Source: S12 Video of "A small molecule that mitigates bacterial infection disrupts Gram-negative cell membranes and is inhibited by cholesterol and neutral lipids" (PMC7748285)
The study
The authors examine JD1, a small lipophilic molecule picked from a screen for compounds that lower the load of Salmonella Typhimurium inside macrophages. They test how it acts on bacteria and on mammalian cells, using broth cultures, cultured cells, liposomes and mice.

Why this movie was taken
It is one of a dose series (0.25 to 64 µM) on live mouse RAW 264.7 macrophage-like cells; no infection is described for this experiment. Cells were loaded with Nile red (red), a lipophilic dye that stains membranes and lipids, kept in a low concentration of the dye, then given JD1. This movie is the 8 µM dose, in 0.32% DMSO. The label reads "D13 8 uM"; D13 is presumably a lab code for JD1. The grey image appears to be transmitted light. Single panel; the red signal is a maximum projection of five confocal planes over 15 µm, 40x objective. One frame per hour, printed clock 0 to 16 hours. Scale bar 20 µm.

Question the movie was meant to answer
At this dose, do the Nile red staining, shape, number or survival of the macrophages change over time, and if so, when and how?

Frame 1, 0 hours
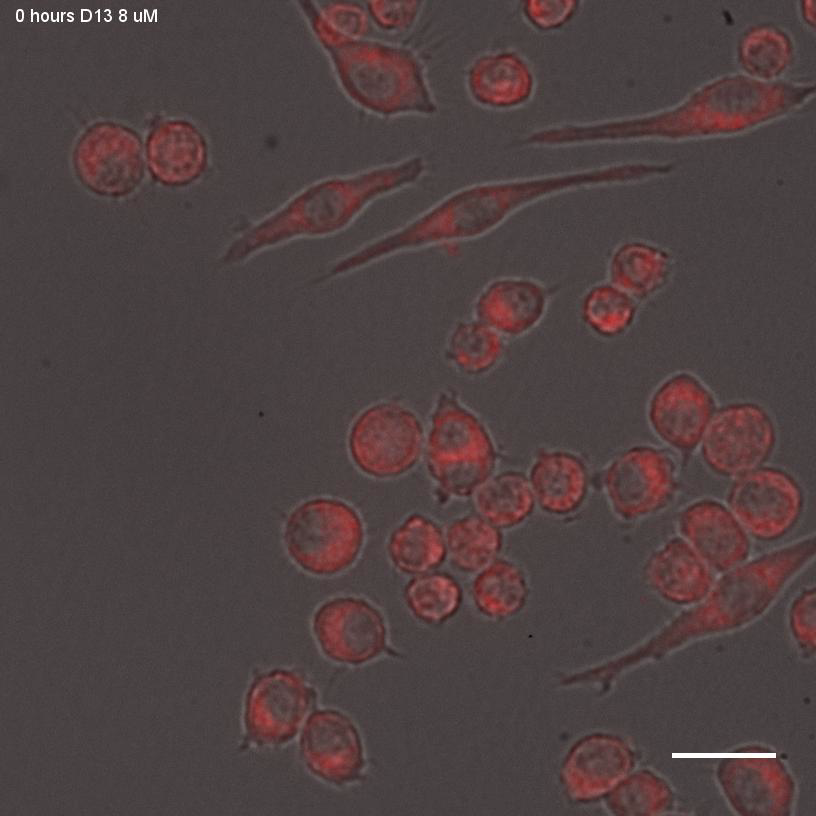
These RAW 264.7 macrophage-like cells start the experiment intact, attached and apparently growing. Nile red partitions into their lipids, so it reports the endoplasmic reticulum and other internal membranes, the plasma membrane and any neutral-lipid droplets. Most cells hold diffuse to finely mottled cytoplasmic stain around a dimmer nucleus, which has little membrane, and few show discrete bright droplets. The stain is often strongest beside the nucleus, where ER and Golgi are probably densest.

The population is mixed, as is usual for this line: most cells are round and 10 to 15 µm across, some with short spikes or ruffles, while a few are stretched into bipolar spindles tens of micrometres long, a shape that needs adhesion and an organised cytoskeleton. Touching pairs and clusters are probably recent sisters. One cell has two nuclei separated by a membrane-rich band, so it is either binucleate or finishing division. A large round cell beside it, stained evenly with no clear nucleus, may be in mitosis.

JD1 is lipophilic, so it could enter these same membranes. Damage might appear as blebbing, swelling, detachment or altered staining; stressed lipid metabolism might appear as droplets; tolerance would mean continued movement and division. I see no widespread blebbing or lysis yet, so this frame is the baseline.

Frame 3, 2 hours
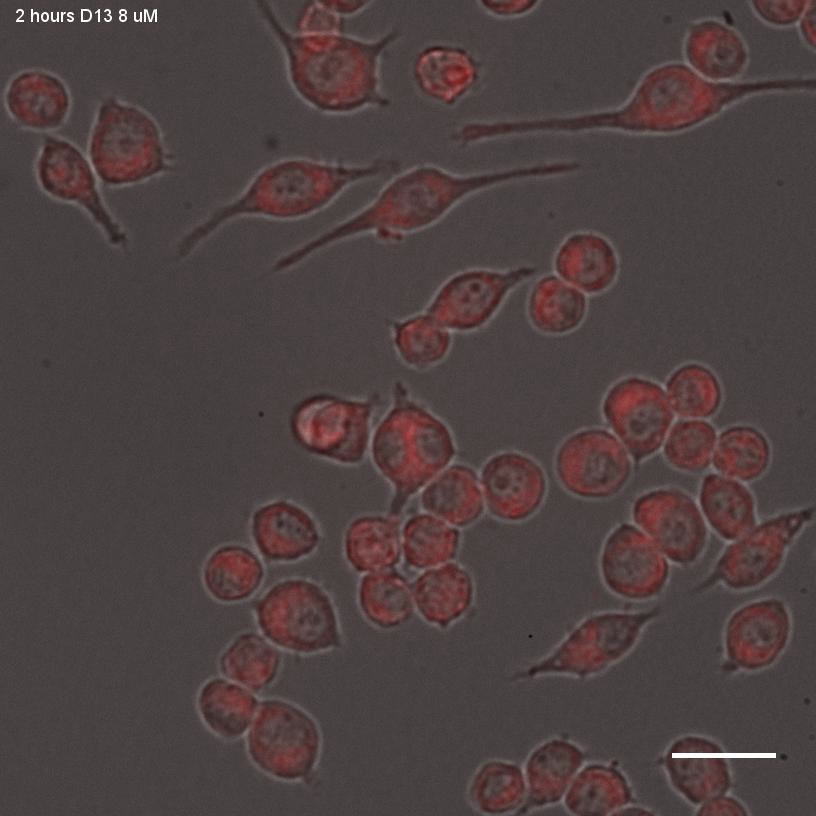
The macrophages keep dividing in their first two hours with JD1, so this dose does not acutely block chromosome segregation or cytokinesis. The large, evenly stained round cell has become two overlapping cells, supporting the mitosis guess. Another large round cell, one of the upper-left pair, one of the lower-left pair and two in the right-hand cluster have also each been replaced by two. The lower-right spindle rounded, divided and respread as two shorter spindles. These cells had probably committed to division before JD1 acted, so later cycles are the stronger test.

The cell with two nuclei stays whole as its nuclei come to lie side by side, so it is better read as binucleate than finishing division. Spindle cells keep their long processes, and I see no lysis or widespread blebbing; the shared sideways displacement is a field shift, not migration.

Nile red is about 14% dimmer and smoother, without droplet build-up. All of that loss came within the first hour and then stopped. Cells given only 0.25 µM JD1 dim by the same fraction over the same hour, so this is most likely the dye re-equilibrating after the loading solution was replaced by a weaker one, not a JD1 effect.

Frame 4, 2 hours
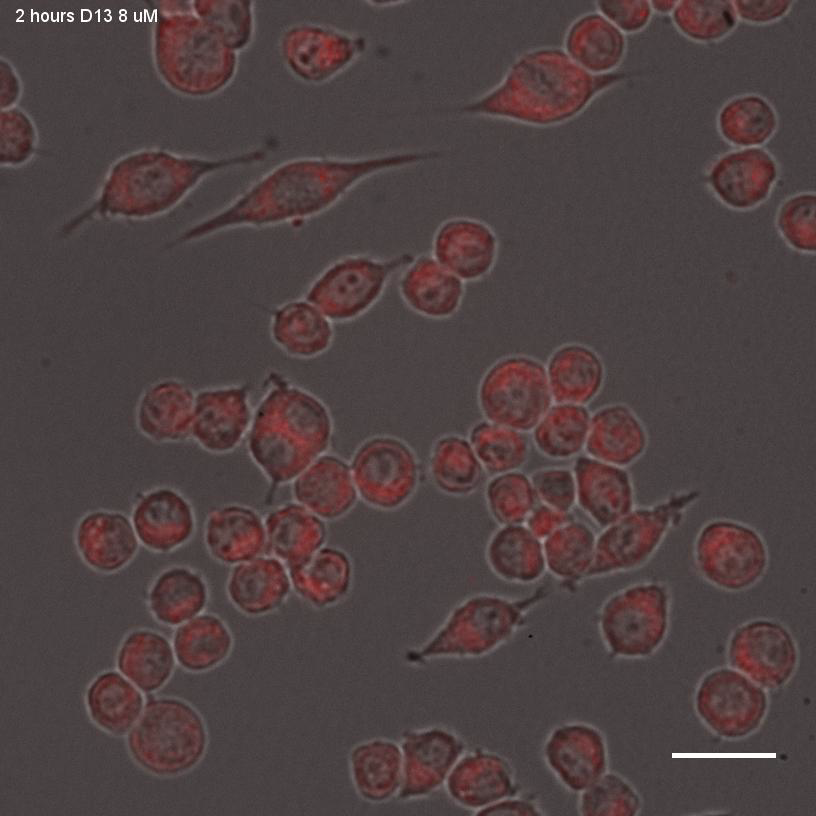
Macrophages are still completing division with JD1 present. In the right-hand cluster, one large round cell has become two smaller ones, and its two large neighbours now appear to be four. The small, strongly stained body between those four could be part of an overlapping cell or a fragment. Among the lower-left cells, another large cell is now two. The clock prints 2 hours on both frames, but they are an hour apart, so all of these cells finished within about an hour. They could still have entered the cycle before exposure.

The overlapping pair beside the binucleate cell has separated into two intact cells, confirming that division, while the binucleate cell remains whole. A large cell at the top has lost its processes, rounded and lost its clear nuclear outline, and the upper-right spindle's arms have shortened. Both probably reflect remodelled adhesion and cytoskeleton, perhaps before mitosis, although early JD1 stress is possible. Other spindles keep their arms.

Nile red remains cytoplasmic and mottled, without widespread droplet build-up, blebbing or lysis. Cells newly visible on the right mainly reflect the field shift, so total counts would mislead.

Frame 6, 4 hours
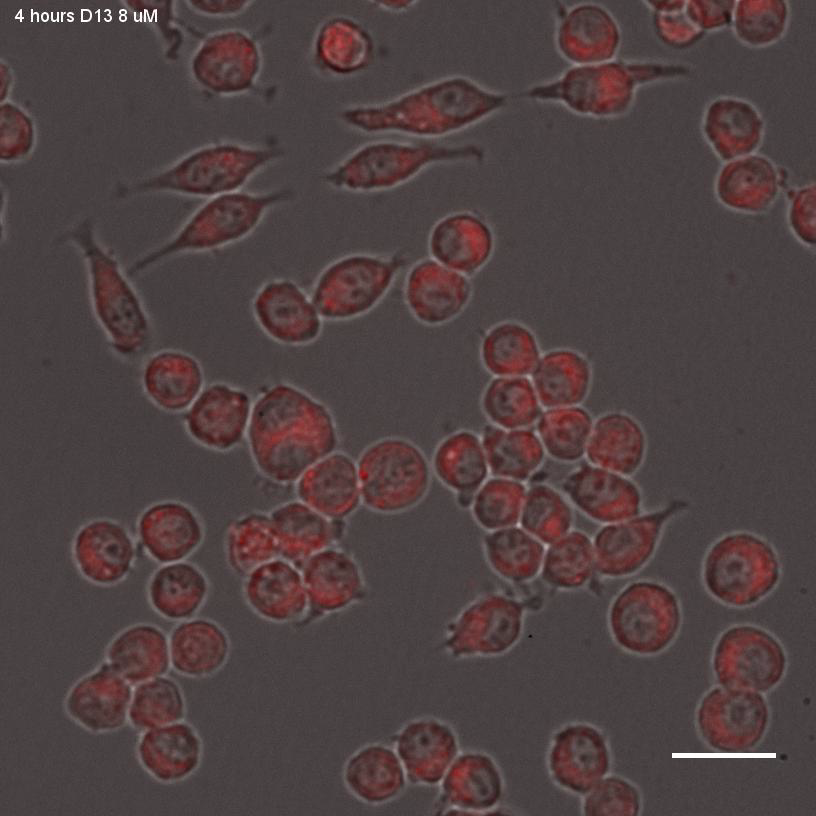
The macrophages are still proliferating four hours into JD1. Three spindles, including the upper-right one whose arms had shortened, have each given rise to two cells, so its retraction is best read as preparation for mitosis. Daughters of the longest spindle separated along its axis, first joined by a thin strand, probably a late intercellular bridge or retraction fibre. They and most other spindle daughters have respread and moved apart, so adhesion, cytoskeleton and motility still work. Large round cells in the right-hand and lower-left clusters have also divided, and the enlarged, evenly stained cell near the binucleate one may be next.

The large top cell that rounded up has been replaced by a smaller cell that has regained a nucleus and short processes, so it too probably divided, although the field edge hides a second daughter. A different cell beside it, small and strongly stained since the start, has contracted into a compact sphere. That could be early death or ordinary rounding, and one cell cannot implicate JD1.

Nile red elsewhere remains mainly reticular and perinuclear. Discrete bright puncta, possibly lipid droplets, have appeared in a minority of cells, with no lysis.

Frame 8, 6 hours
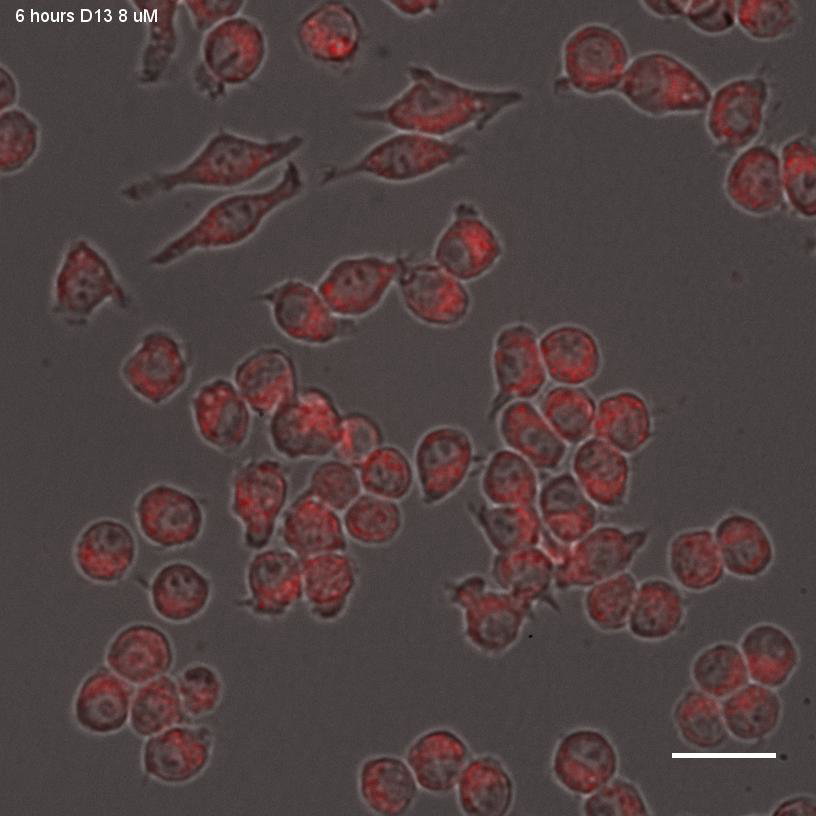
The macrophages still complete mitosis up to six hours into JD1, so a general cell-cycle block is increasingly unlikely. The evenly stained cell near the binucleate one has divided, as predicted, and four large round cells at lower right have become eight; one of these first enlarged, rounded and stained evenly, losing its distinct nucleus, as expected when the nuclear envelope breaks down. The binucleate cell has given way, within the last hour, to two or three smaller cells. A neighbour that had also enlarged may account for the third, so crowding hides how many daughters it made.

One lower-left cell broke into a cluster of dark blebs and left a shrunken body, consistent with apoptosis. As a single event, it could be background death. The compact, strongly stained top cell has loosened its sphere, ruffled and gathered its Nile red to one side, so it is still active.

Other cells ruffle, extend and shorten arms, so their actin and adhesions remain dynamic. Nile red is still mainly mottled and perinuclear, but discrete bright foci are now visible in over a third of the cell layer and have about doubled in density in two hours. They are probably lipid droplets starting to accumulate.

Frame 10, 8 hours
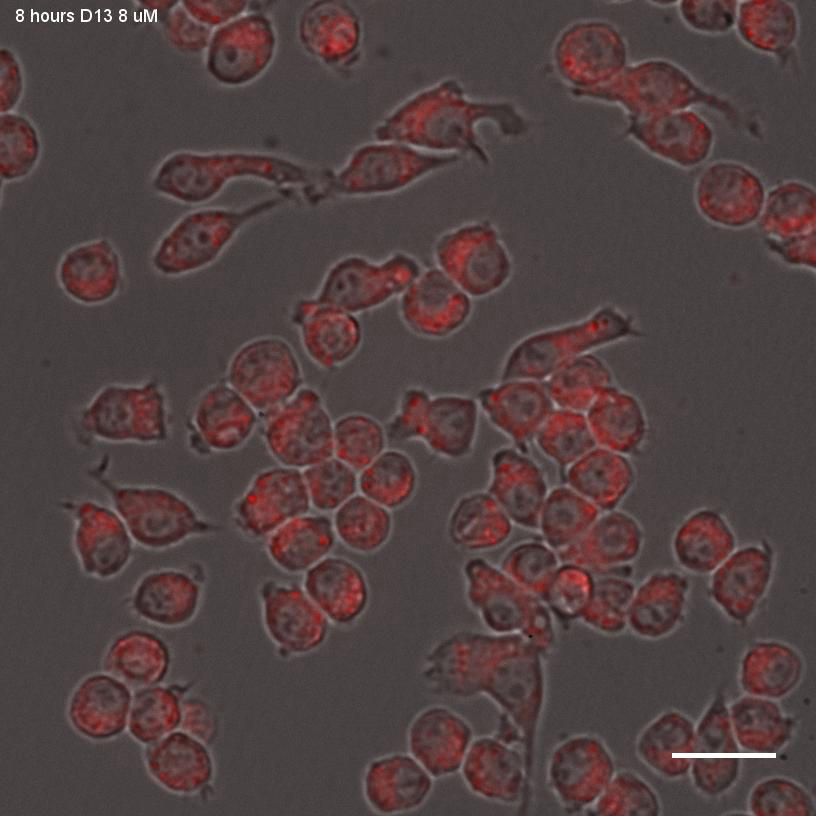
The macrophages now mainly migrate and remodel their shape, showing that actin and adhesion still work eight hours into JD1. The two upper-left spindles change from bipolar to a thick body with one trailing process, probably front-rear polarisation. Several rounded cells on the left and in the right-hand cluster elongate, and a large cell below that cluster spreads a broad, ruffled lamella while keeping a long thin process. Its ancestry is unclear in the crowd.

I cannot trace a clear new division. Many cells divided recently, so most are probably in interphase; a slowing cycle cannot yet be excluded.

The shrunken lower-left body has lost its dark outline and become faint, supporting the earlier death reading. A small, round, strongly stained cell in the right-hand cluster may be dying or sitting on top of its neighbours.

Nile red is shifting across the population from smooth stain to discrete bright foci, now present in about two thirds of the cell layer. Their density has nearly doubled in two hours in cells that still crawl and spread. The foci are probably lipid droplets, so neutral-lipid storage appears to be rising; lipid-rich lysosomes could look similar. Death is not spreading.

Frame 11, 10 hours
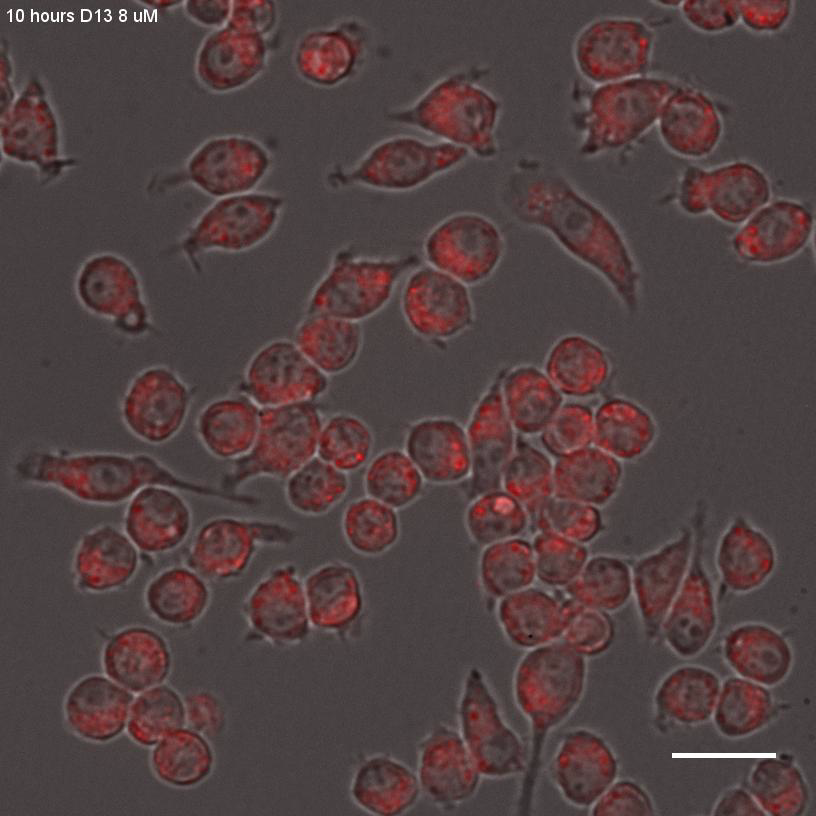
The macrophages stay motile ten hours into JD1, repeatedly breaking and rebuilding their polarity. Both upper-left cells now carry short processes on the side opposite their earlier tails, and their bodies have moved several micrometres toward where those tails lay, so they have retracted the old rear and probably reversed direction. The large cell below the right-hand cluster has withdrawn its ruffled lamella, leaving a rounded body on one long process. A spindle at the top of that cluster has probably crawled about 25 µm away, and a left-hand cell has stretched into a long bipolar spindle. These changes require working actin and adhesion.

I again see no clear division. That still fits interphase after the early burst, but cycle slowing remains possible.

One right-hand cell holds a bright, refractile, Nile red-positive inclusion, perhaps a large droplet or an engulfed body. The strongly stained cell nearby has probably dimmed, weakening its death reading, while the compact top cell remains small and bright. Smaller bright foci keep multiplying, now in over 70% of the cell layer, so the probable droplet build-up involves most cells. I see no widespread lysis.

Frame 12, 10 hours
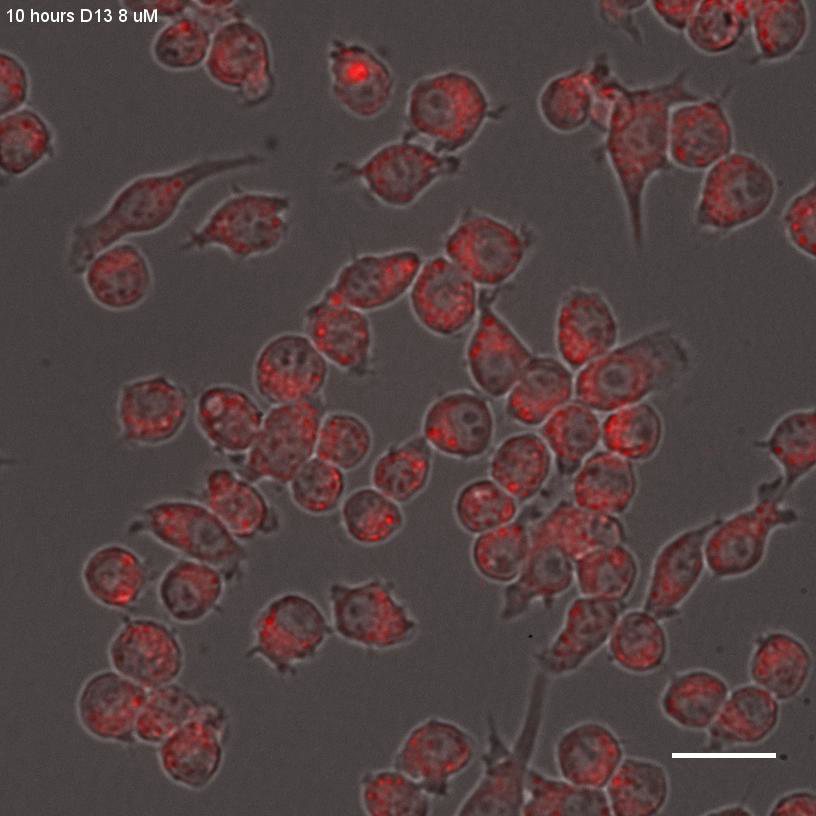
The macrophages remain highly motile, so their actin and adhesions still turn over with JD1 present. One upper-left cell has probably stretched from a short, compact shape into a long bipolar spindle, while the long left-hand spindle has withdrawn its tail and become plump. A cell low in the right-hand cluster has flattened and spread a ruffled lamella. These opposite changes fit ordinary cycling between extension and retraction better than a shared toxic response. Both frames print 10 hours but are an hour apart, so each change takes an hour or less.

The compact top cell has re-expanded and regrown short spikes, arguing against early death. Its Nile red is now concentrated in one large bright deposit, perhaps neutral lipid or engulfed membrane debris. The refractile inclusion in the right-hand cluster is no longer distinct; it may have dispersed or left the focal range.

I see no clear division or lysis. Small bright Nile red foci, probably lipid droplets, continue to increase and now mark about four fifths of the cell layer, so lipid storage has probably shifted in most cells, not only in the top cell.

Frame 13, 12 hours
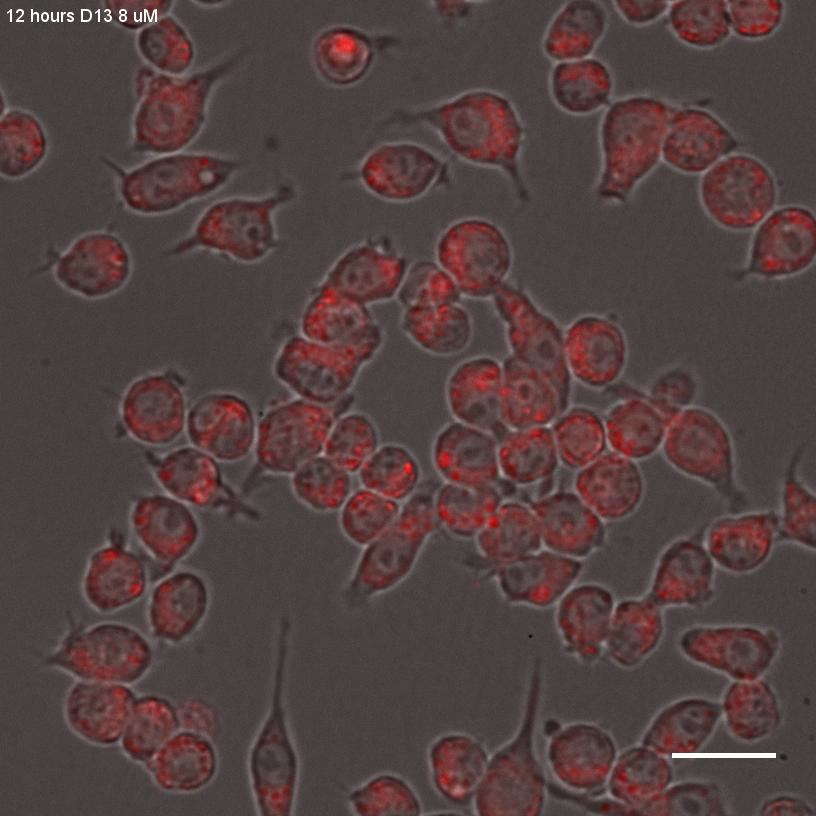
The macrophages remain motile and spread twelve hours into JD1, and at least one has probably divided. Where a large round cell sat just above the central gap, two smaller overlapping cells now lie. If they are its daughters, this is the first likely division since the early burst and weakens the idea of a halted cycle, though a crawling neighbour is an alternative. A large, evenly stained round cell at upper right has lost its clear nucleus and may be entering mitosis.

Two cells below the left-hand group have left their positions: one probably joined the cluster as a stretched cell with a leading lamella, the other probably became the long spindle below. A round upper cell has grown several processes, so adhesion and actin still remodel.

The compact top cell has rounded again but keeps its bright lipid-rich deposit and one thin process; its rounding comes and goes, so it is not a sign of death by itself. Two small, pale bodies lie beside clusters: the lower-left one is the remnant of the cell that blebbed, the other may be a dying cell or fragment. Nile red foci, probably lipid droplets, are denser again and mark more than four fifths of the cell layer, without widespread lysis.

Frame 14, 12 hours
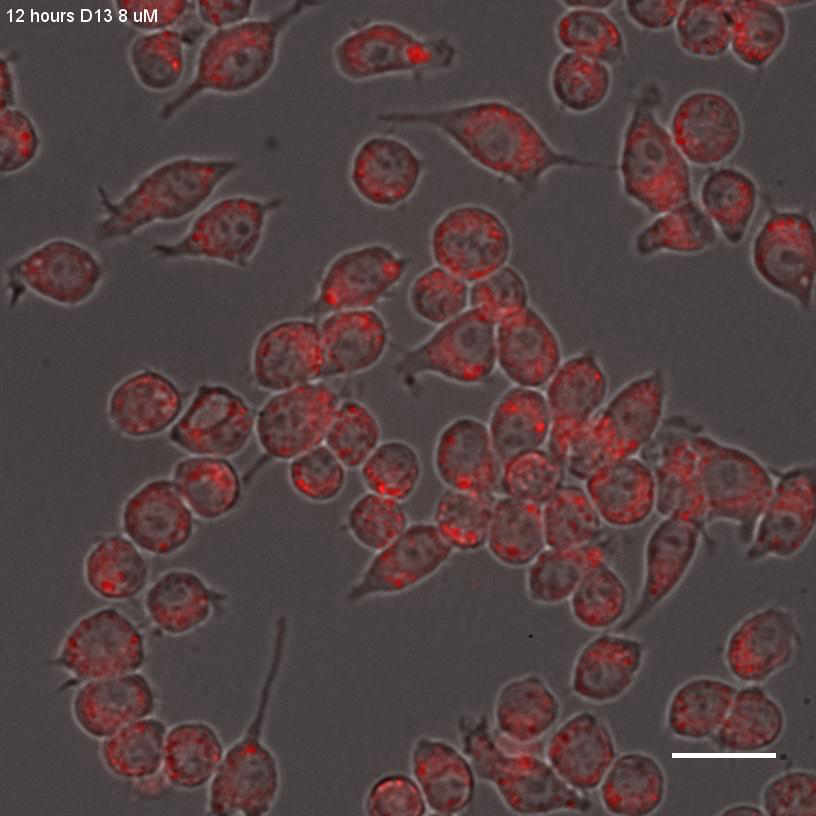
The macrophages still divide and spread this late in JD1, further weakening a lasting cell-cycle block. The evenly stained round cell at upper right has probably divided, as predicted: two smaller cells now lie below a re-elongated neighbour, and another neighbour has apparently rounded into a large, evenly stained cell, perhaps the next to enter mitosis. Above the central gap, the overlapping pair now lies side by side as two intact cells, supporting that earlier division, and the large round cell above them has also lost its clear nucleus. Both frames print 12 hours but are an hour apart.

The compact top cell has elongated and extended a ruffled end, which argues strongly against early death. It keeps its bright lipid-rich deposit, so that store is compatible with survival and movement. Other cells become long spindles while one upper cell rounds up, fitting continued actin and adhesion turnover. One pale body persists faintly, probably debris.

Bright Nile red foci, probably lipid droplets, now mark nearly nine tenths of the cell layer, including cells that crawl and some that round for mitosis. The build-up is therefore population-wide, yet neither stops division nor causes lysis.

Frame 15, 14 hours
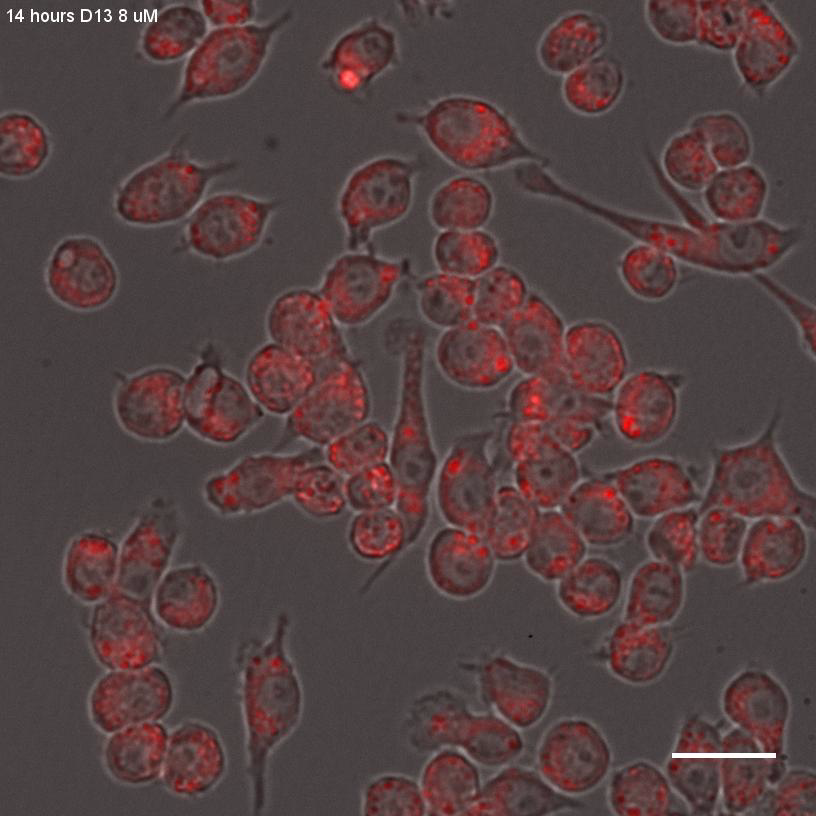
The macrophages are clearly still dividing fourteen hours into JD1. The enlarged, evenly stained cell at upper right is now two smaller cells pressed together, as predicted, and the large round cell above the central pair has been replaced by two stacked cells, most likely its daughters. With the divisions at 12 hours, this looks like another round of mitosis after the lull and argues against a lasting block, although these need not all be second cycles.

Migration also continues. A spindle below the central gap has pushed its leading end nearly 40 µm into it behind a thin lamella and moved its nucleus about half as far, while its rear stays anchored. A lower-left cell has pulled its body along its long process and now trails a tail. Others round up, including the compact top cell, which keeps its bright deposit.

Two left-hand cells hold clear, weakly stained compartments, perhaps macropinosomes or other vacuoles. Coarse Nile red foci, probably lipid droplets, mark nearly nine tenths of the cell layer, but their density has barely risen in the last hour, so the build-up may be levelling off. I see no lysis.

